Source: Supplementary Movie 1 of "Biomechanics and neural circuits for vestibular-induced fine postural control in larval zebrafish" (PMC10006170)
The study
The authors roll-tilt 6-day-old zebrafish larvae, film their behaviour, and study the mechanics, neurons and muscles involved in posture.

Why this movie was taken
It is the basic behavioural test. An intact, unrestrained larva (genotype not stated) is in a small water-filled chamber in a dark room under infrared light, with no fluorescent marker. The chamber is tilted left-down by 20° from 0 s. Trials with swimming were left out. Top left: frontal view, mirror-flipped so that left and right match the dorsal view; right: dorsal view, head at the top. L and R mark the fish's sides. Middle left: chamber tilt angle (°) against time, axis -2 to 8 s; the black line shows the time reached. Both cameras turn with the chamber, so the walls stay still in the images and the fish is seen relative to the tilted chamber. Filmed at 100 frames per second; after original speed, 0 to 2 s is replayed at 0.2× speed. Arrowheads were added by the authors to mark a place on the body. No scale bar.

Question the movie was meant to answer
How do the head and body of a larva behave when its chamber is tilted in roll?

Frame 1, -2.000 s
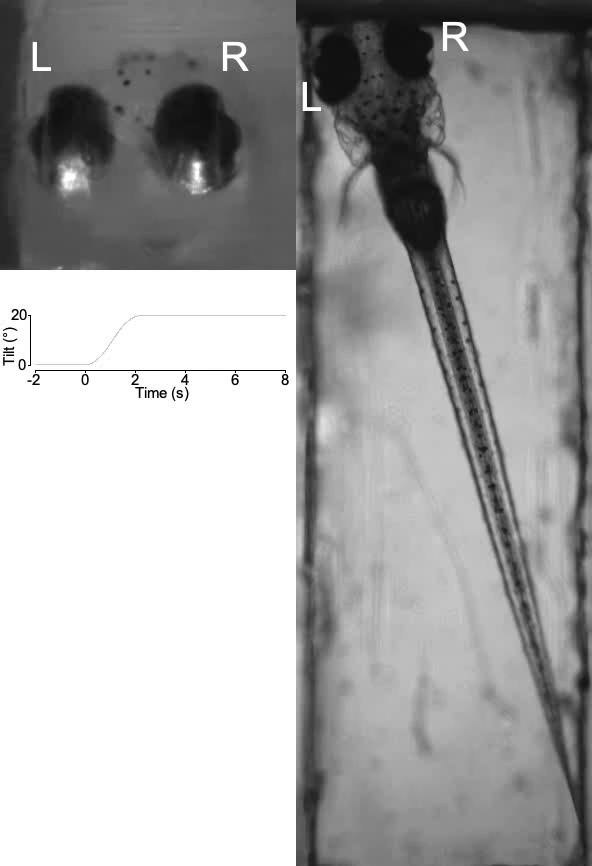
The larva is resting upright and holding its body straight, the baseline against which its response to roll will be judged. Its eyes sit level in the frontal view, the trunk and tail form a nearly straight line behind the head, and both pectoral fins are held partly out from the body. The body lies obliquely in the chamber, but this reflects its heading, not a bend.

At 6 days, a zebrafish floats with the help of a gas-filled swim bladder, probably within the dark, swollen trunk region just behind the fins. Buoyancy and weight do not act at the same point, so roll stability is not guaranteed passively. From other work, the utricular otoliths in the inner ears load hair cells according to head tilt, and vestibular neurons relay that signal to eye muscles and, through brainstem and spinal pathways, to trunk muscles. None of these cells is visible here.

With infrared light only, the larva has essentially no visual horizon, so gravity sensing is probably its main cue. The chamber is still at 0°. The coming left-down tilt will test whether the fish is carried along with the chamber or rights itself, and whether it can do so without swimming, using changes in body posture or fins.

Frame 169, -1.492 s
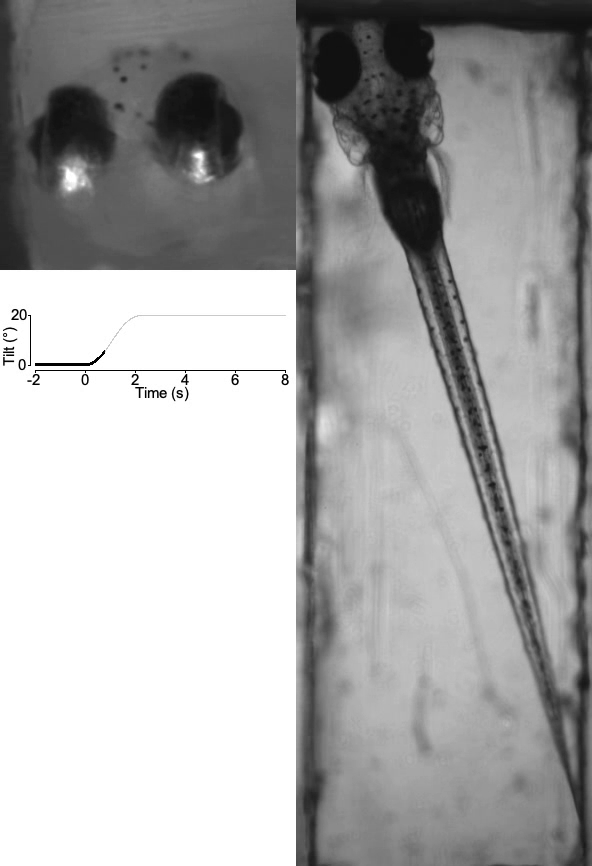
The larva is now being rolled left-down, and its head is going over with the chamber rather than staying level. The plot's own clock reads about 0.8 s, with the chamber near 5°. Through the 2 s baseline the eyes stayed within 1-2° of level. Now the right eye sits higher than the left and the head pigment spots have shifted leftward. The chamber wall visibly tilts in the frontal view, so that view shows roll relative to gravity: the head has gone about 6° left-down from rest, essentially the chamber's own angle.

The dorsal camera does turn with the chamber, and there the swim bladder has just begun to edge left while the eyes and tail stay in place, making the right side very slightly concave. The fish has hardly rolled relative to that camera, so this is probably a true, incipient bend. The utricles are probably signalling the roll already, and weak right-side trunk muscle could be answering it, but neither is visible.

The pectoral fins beat repeatedly before and during the tilt, so their position is not evidence of a righting response. The tail makes no swimming strokes.

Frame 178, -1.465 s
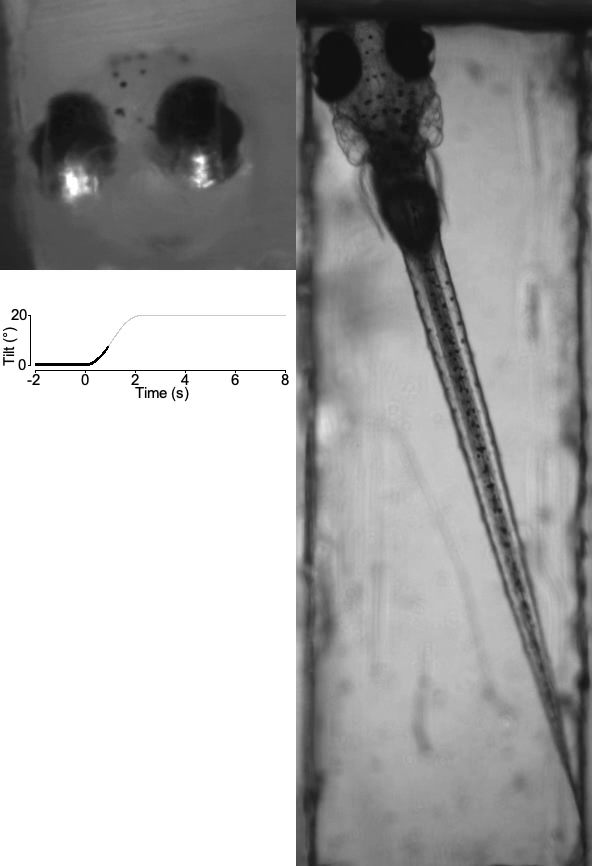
The larva is still being carried over with its chamber, but its trunk is already bending. By the plot's clock about 0.15 s has passed, to roughly 0.9 s, and the chamber has turned a couple of degrees further, to about 7°. The right eye is raised slightly more above the left, so the head is now about 7° left-down to gravity, still matching the chamber. The roll that the utricles report should therefore be growing.

The swim bladder and adjoining trunk shift further left while the eyes and tail stay in place, so the right-side concavity reaches about 3°. Gas moved toward the lowered side would make buoyancy act left of weight, a torque that lifts the left side, though the head has not yet slowed.

Both eyes and the head spots also sink slightly together, a small descent or nose-down pitch rather than roll.

Both pectoral fins swing away from the trunk and fold again. Similar movements occurred before the tilt, so they are not specific to it. Trunk-muscle contraction on vestibular command is the likely cause of the bend, but it is not seen.

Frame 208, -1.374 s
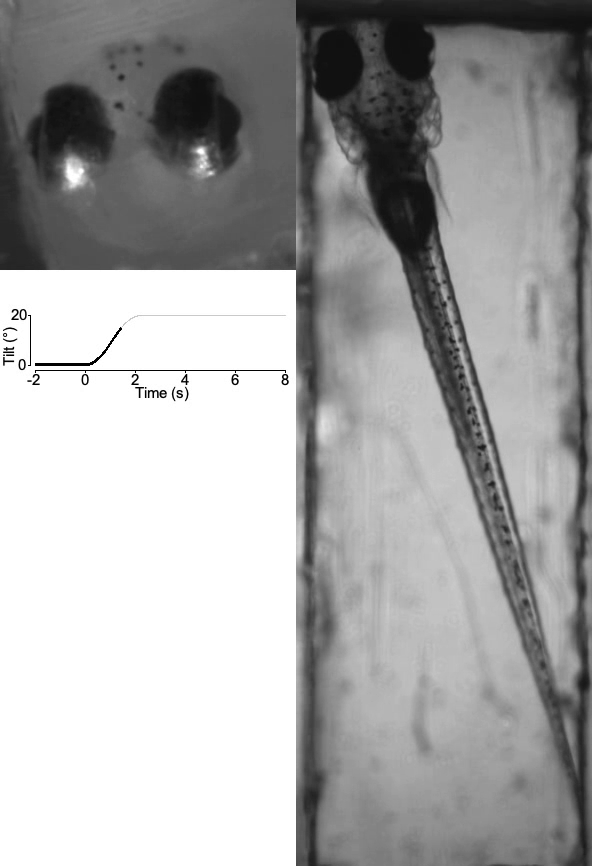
The larva stops following its chamber: between about 0.9 and 1.45 s on the plot's clock the tilt doubles from about 7° to 15°, but the head gains only about 2°. It reaches roughly 9-10° left-down to gravity by about 1.1 s and then holds there, although the chamber keeps going. The fish is therefore already resisting the roll, and the utricular signal should have levelled off.

Its trunk bend deepens at the same time. The swim bladder moves further left between a nearly stationary head and tail, taking the right-side concavity to about 5°. This fits weak, sustained contraction of right, ear-up trunk muscle moving buoyancy toward the lowered side, but no muscle activity is visible.

The pigment-cell row drifts toward the right flank in the dorsal view. That camera is turning with the chamber, so a fish lagging behind the chamber looks rolled right-down to it. The drift supports the same conclusion for the trunk, and a little of the apparent bend could now come from this change in projection.

The head bobs up as the pectoral fins swing out and sinks as they fold, so the sinking I noted earlier was part of this rhythm.

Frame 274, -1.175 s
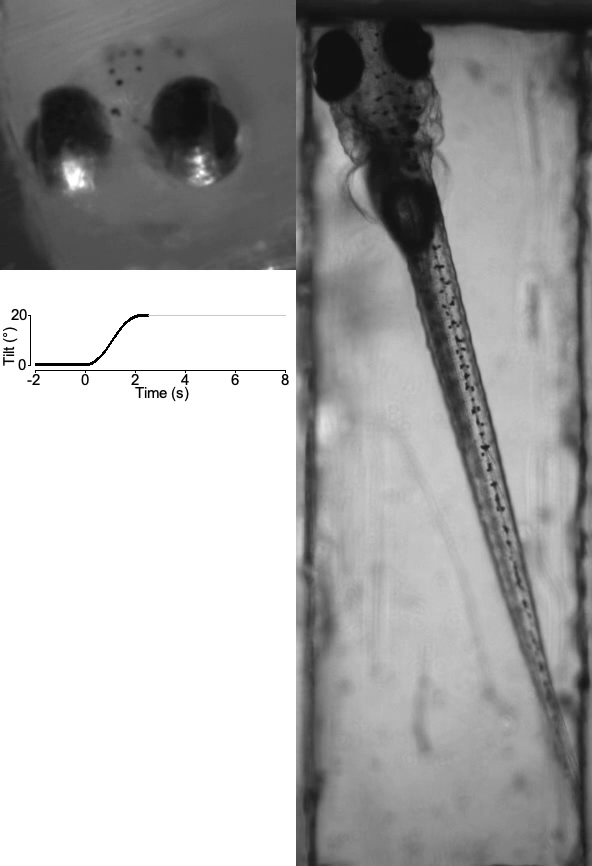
The larva checks its roll and begins to turn back while its chamber finishes tilting. By the plot's clock about 1 s passes (1.45 to 2.5 s), and the chamber goes from 15° to 20° and stops. The head stays near 10° left-down to gravity until about 1.7 s, then eases back by some 3-5°, as the right eye ends less elevated over the left. It is thus far more upright than the chamber. The remaining tilt should still drive vestibulospinal neurons, which in larvae respond mainly to sustained tilt, largely through the utricle (PMC9908314).

The trunk bend peaks at about 1.7 s, with the right side concave by roughly 6°, and then relaxes to less than half of that as the swim bladder moves back rightward. The bend is therefore deepest just as the head stops going over, as expected if buoyancy shifted toward the lowered side opposes the roll. Muscle contraction is inferred, not seen.

Trunk pigment lies further right in the dorsal view because the fish has become more upright than the tilted camera.

Both pectoral fins swing out and fold several times, the left sometimes more widely; similar strokes preceded the tilt.

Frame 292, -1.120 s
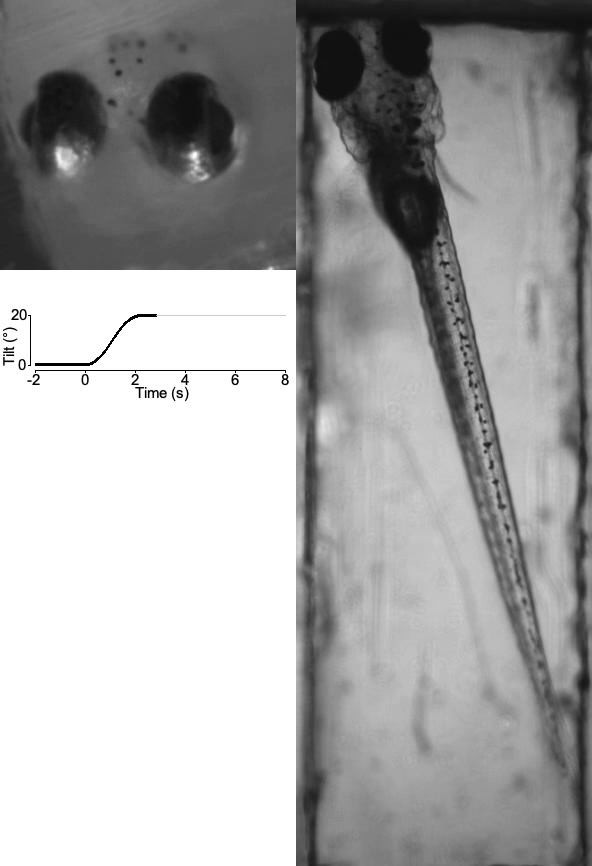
The larva is now clearly righting itself. The plot's clock moves from about 2.5 to 2.85 s with the chamber stationary at 20°, and in this third of a second the head turns 3-4.5° toward upright. The right eye began above the left and the two are now about level, while the head spots shift rightward, so the head is within several degrees of level with gravity even though the chamber is not. This is the fastest roll so far in the righting direction, about 10-13° per second, and it comes from the fish.

The wobble tied to the head's bobbing is only about 1°, so it cannot account for the turn.

The trunk nearly straightens: the swim bladder moves back rightward, and little of the right-side concavity remains. That is what a reflex should do as its stimulus disappears, the utricular roll signal falling as the head comes level, although straightening could also be elastic recoil.

The tail makes no swimming strokes. The pectoral fins fold and the right is then caught swung out, with no consistent drive on the lower side, so buoyancy acting through the bend is a likelier source of torque than the fins.

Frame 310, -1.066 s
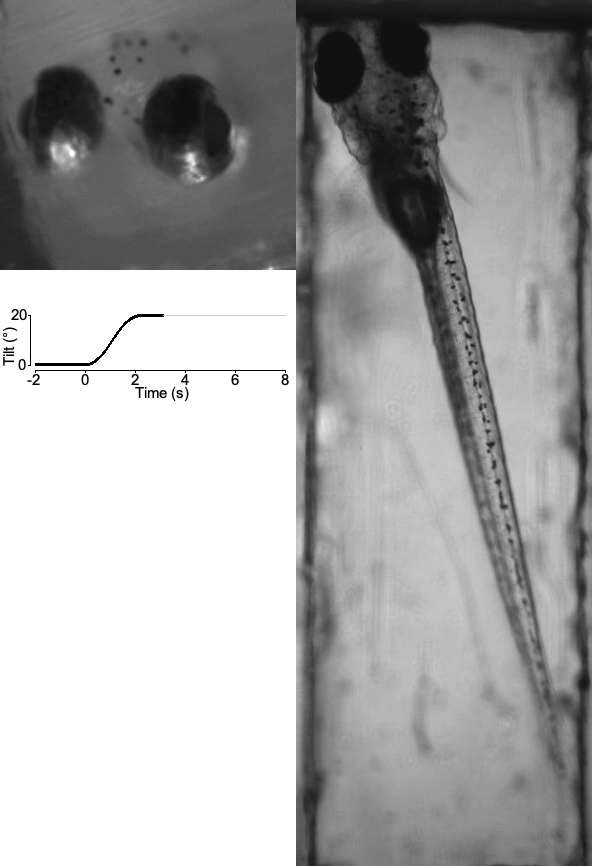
The larva continues turning to upright and is now about level. By the plot's clock about 0.3 s passes, to roughly 3.15 s, with the chamber still at 20°. The eyes began level and the left now rides above the right, a further roll of about 3°. Judged by the eyes the head has gone a few degrees beyond level; judged by the head spots it is still about 3° short, so it lies within about 4° of upright. The small difference could reflect eye counter-rotation or pitch. The roll signal in the utricles should be nearly gone.

The swim bladder and the trunk behind it move rightward relative to the head, back past their starting alignment. This is the straightening of the right-side concavity as the fish comes upright, not a new corrective bend. The level fish now looks strongly rolled right-down to the tilted dorsal camera, so any slight opposite curve is probably projection.

The right fin folds and reopens and the tail makes no swimming strokes, so the fish has righted without swimming.

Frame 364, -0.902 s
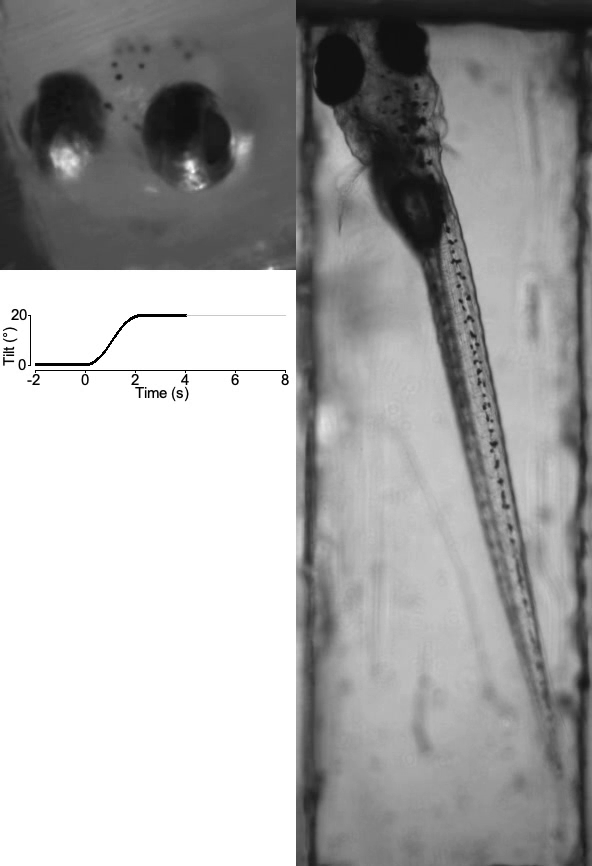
The larva finishes righting and settles close to upright. Over about 0.9 s on the plot's clock (to roughly 4.05 s), with the chamber still at 20°, the head rolls only another 1-2.5°, mostly in the first 0.4 s, and then holds apart from a 1° wobble with each bob. Its pigment spots are back near their resting orientation and the left eye stays a few degrees above the right, so the head is level or slightly past it. The roll slows because the fish has arrived, not because it is being held tilted; the utricular roll signal should be near its resting value.

The trunk has rolled with the head. Its dorsal pigment row lies far over to the right flank in the dorsal view, as expected of a level body seen by a camera tilted 20°, and the swim bladder shows only a small further rightward shift. The right-side concavity that accompanied the tilt is gone; slight remaining curvature could be projection.

The pectoral fins keep beating about three times a second. The sides look open in turn, but each stroke is so brief here that this may only be the moment caught. The tail makes no swimming strokes.

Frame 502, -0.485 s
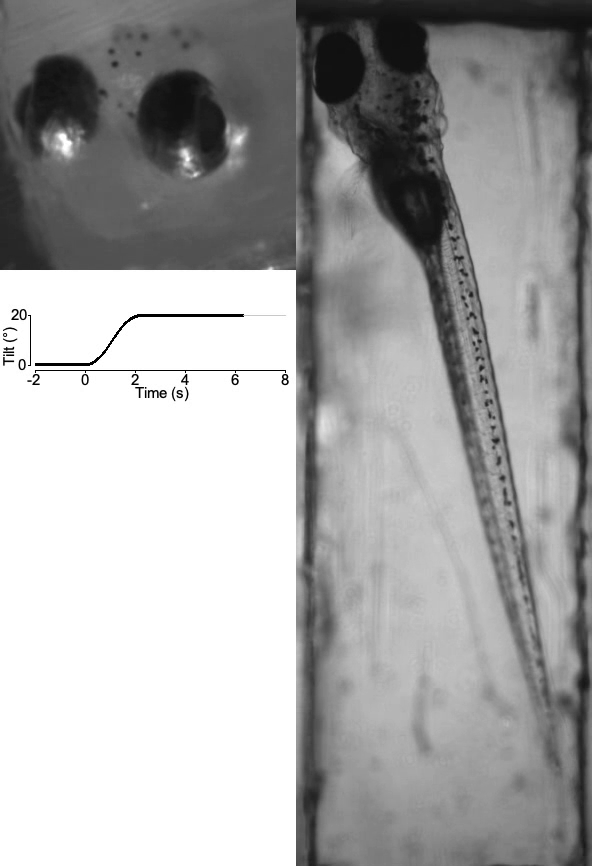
The larva holds the upright posture it has regained. The plot's clock runs from about 4.05 to 6.35 s with the chamber still at 20°. The left eye ends slightly higher above the right, a drift of only about 2° that rises and falls as the head bobs. The head is level or a few degrees right-down to gravity: about 1° by its pigment spots and about 6° by the eyes. Most of the correction therefore came within about 1.5 s of the chamber stopping, and it was essentially complete.

With the head near level, the utricles are probably reporting little roll, so little corrective drive should be needed. Holding steady on a 20° slope for seconds shows that the fish orients to gravity rather than to its chamber.

The swim bladder and dorsal pigment row hold their positions and the tail makes no swimming strokes, so no new bend is building. Small muscle adjustments would not be seen. The pectoral fins keep opening and folding, with no clear bias to one side.

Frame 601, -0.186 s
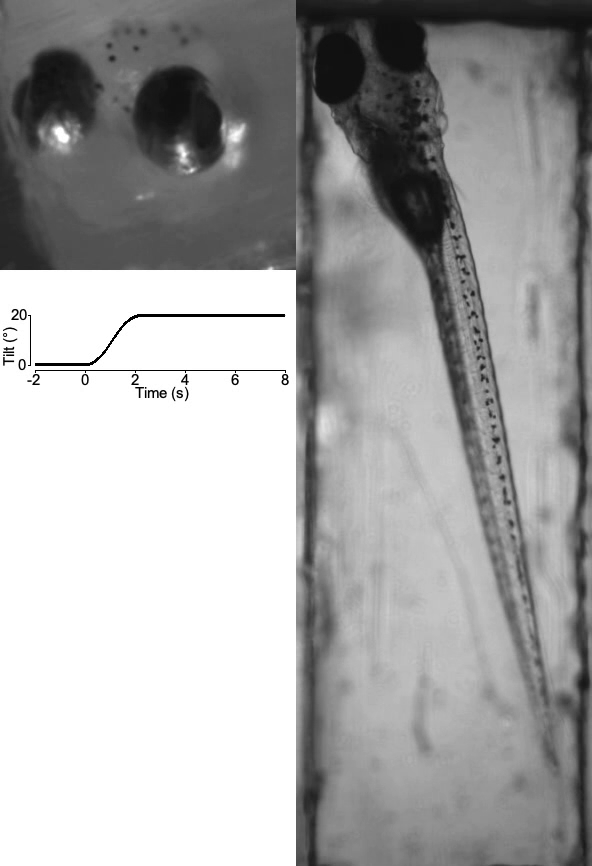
The larva keeps its regained upright posture to the end of the trial and does not slip back toward its chamber. Over the last 1.65 s on the plot's clock (about 6.35 to 8 s), with the chamber still at 20°, the left eye stays above the right, with at most 1° of further roll. The head dips and rises with each fin beat and creeps upward overall, but both eyes and the head spots move together, so this is lift or pitch rather than roll. The head is level or several degrees right-down to gravity (about 2° by the head spots, about 7° by the eyes), so the correction is complete or slightly overshot.

A fish that stays level for several seconds without swimming needs little net roll torque, and the utricular roll signal is probably small. The swim bladder and dorsal pigment row nearly hold their positions, so no new bend is clearly forming or relaxing; muscle activity cannot be seen here. The pectoral fins still open, the left caught at the start and the right at the end, and the tail makes no swimming strokes.

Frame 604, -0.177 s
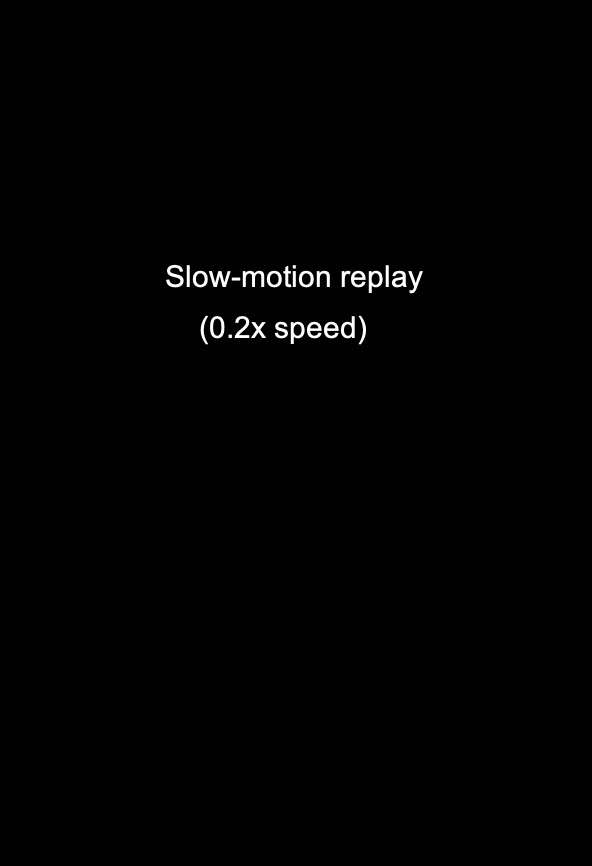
The larva's first showing ends here with its posture restored to about upright, and this interval adds no new behaviour: a title card announces a replay at one-fifth speed. According to the background, the replay covers 0 to 2 s, so we return to the same larva while it is being tilted. It is not a second trial and cannot independently confirm the righting I described.

That window is still the useful one to slow down. The utricular signal should be growing as the head rolls left-down, so any vestibular command to trunk muscle would probably start to act then, before the head righting I saw mostly after the chamber stopped. The first showing placed the start of a shallow bend near 0.8 s. The test is whether the trunk near the swim bladder shifts sideways relative to both head and tail while the fish is still rolling with the chamber, when projection cannot imitate a bend, and whether that precedes the head's return.

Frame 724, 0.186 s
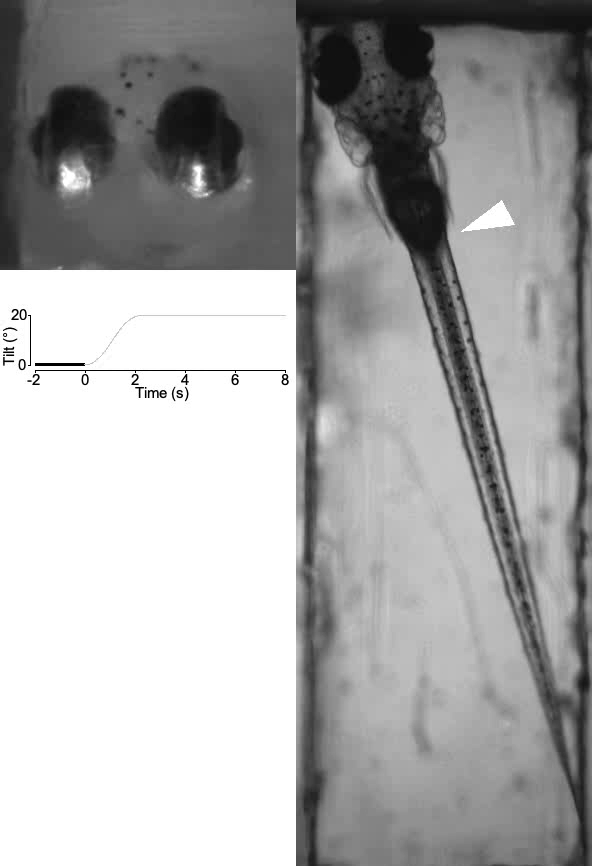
The larva is back at the start of the tilt, upright and straight, so this frame gives the reference posture before any vestibular response. The plot's clock is at 0 s with the chamber near 0°, and the eyes are about level. The head, swim bladder and tail lie along one oblique line, the trunk pigment row runs near the midline, and both pectoral fins are folded back. The utricles should be signalling little roll yet, and any activity holding this posture cannot be seen.

The authors' arrowhead points to the right flank at the rear of the swim bladder, probably where they see a response. A useful bend there would be shallow, with the right side concave: the gas-filled region shifts toward the lowered left while head and tail move relatively right. Buoyancy would then act left of weight and turn the fish upright. No such bend is present yet.

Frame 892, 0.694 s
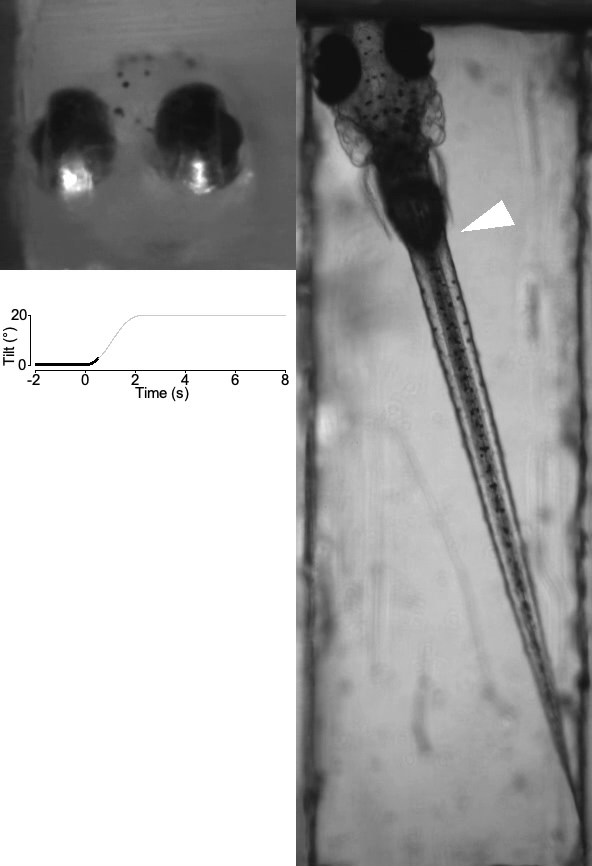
The larva is starting to be tipped over with its chamber and shows no correction yet. By the plot's clock about 0.5 s passes, taking the tilt from 0° to roughly 2-3°. The left eye begins marginally higher; by the end the eyes have swung by about 3° toward right-eye-up, and the head spots have shifted a little leftward. The frontal view shows roll relative to gravity, since the chamber wall tilts in it, so the head has turned left-down by about the same angle as the chamber.

Being carried along like this is expected of a small body in viscous water before any response, and the utricular roll signal has probably begun to grow.

Both pectoral fins swing out and fold twice, roughly symmetrically, and the head bobs each time. They beat in the same way before the tilt, so these strokes are not a response to it. The tail makes no swimming strokes.

At the arrowhead, the rear of the swim bladder and adjoining trunk remain in line with head and tail, so no corrective bend is yet measurable; weak muscle activity could still precede one.

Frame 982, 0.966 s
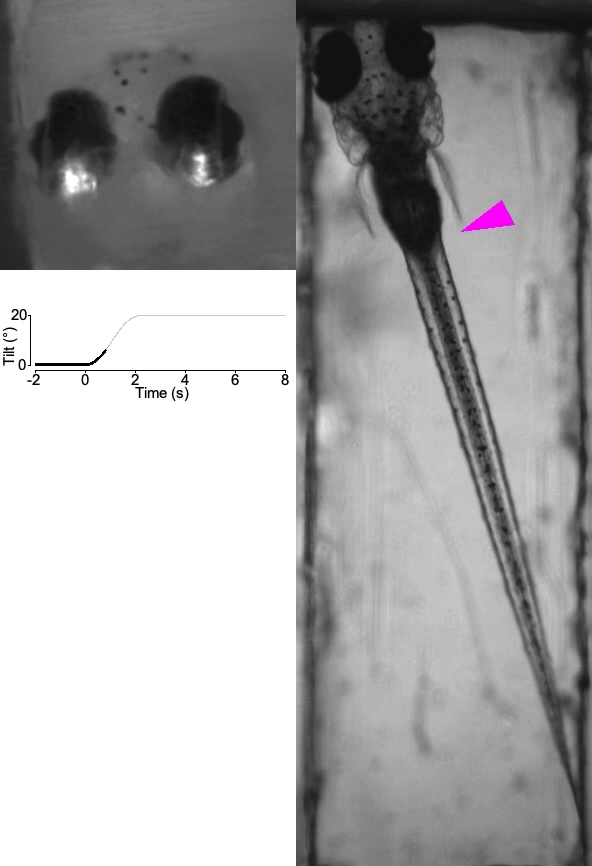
The larva begins its postural response: its trunk bends near the rear of the swim bladder while the head is still being tipped over. The plot's clock runs from about 0.5 to 0.85 s and the tilt from 2-3° to about 6°. The swim bladder and adjoining trunk shift left while the eyes and tail stay in place, making the right side shallowly concave by about 2.5-3°, mostly after 0.65 s. The authors change the arrowhead in this interval, at about 0.75 s, presumably to flag this bend.

The head has gone about 6° left-down to gravity, still equal to the chamber, so the fish has not rolled relative to the dorsal camera, which turns with the chamber. Projection therefore cannot explain the shift. Weak contraction of right, ear-up trunk muscle on vestibular command is the likely cause, moving the gas toward the lowered side and creating righting torque.

Righting has not begun: the right eye rises further above the left.

Both pectoral fins swing widely out together and then partly fold, without a clear one-sided drive.

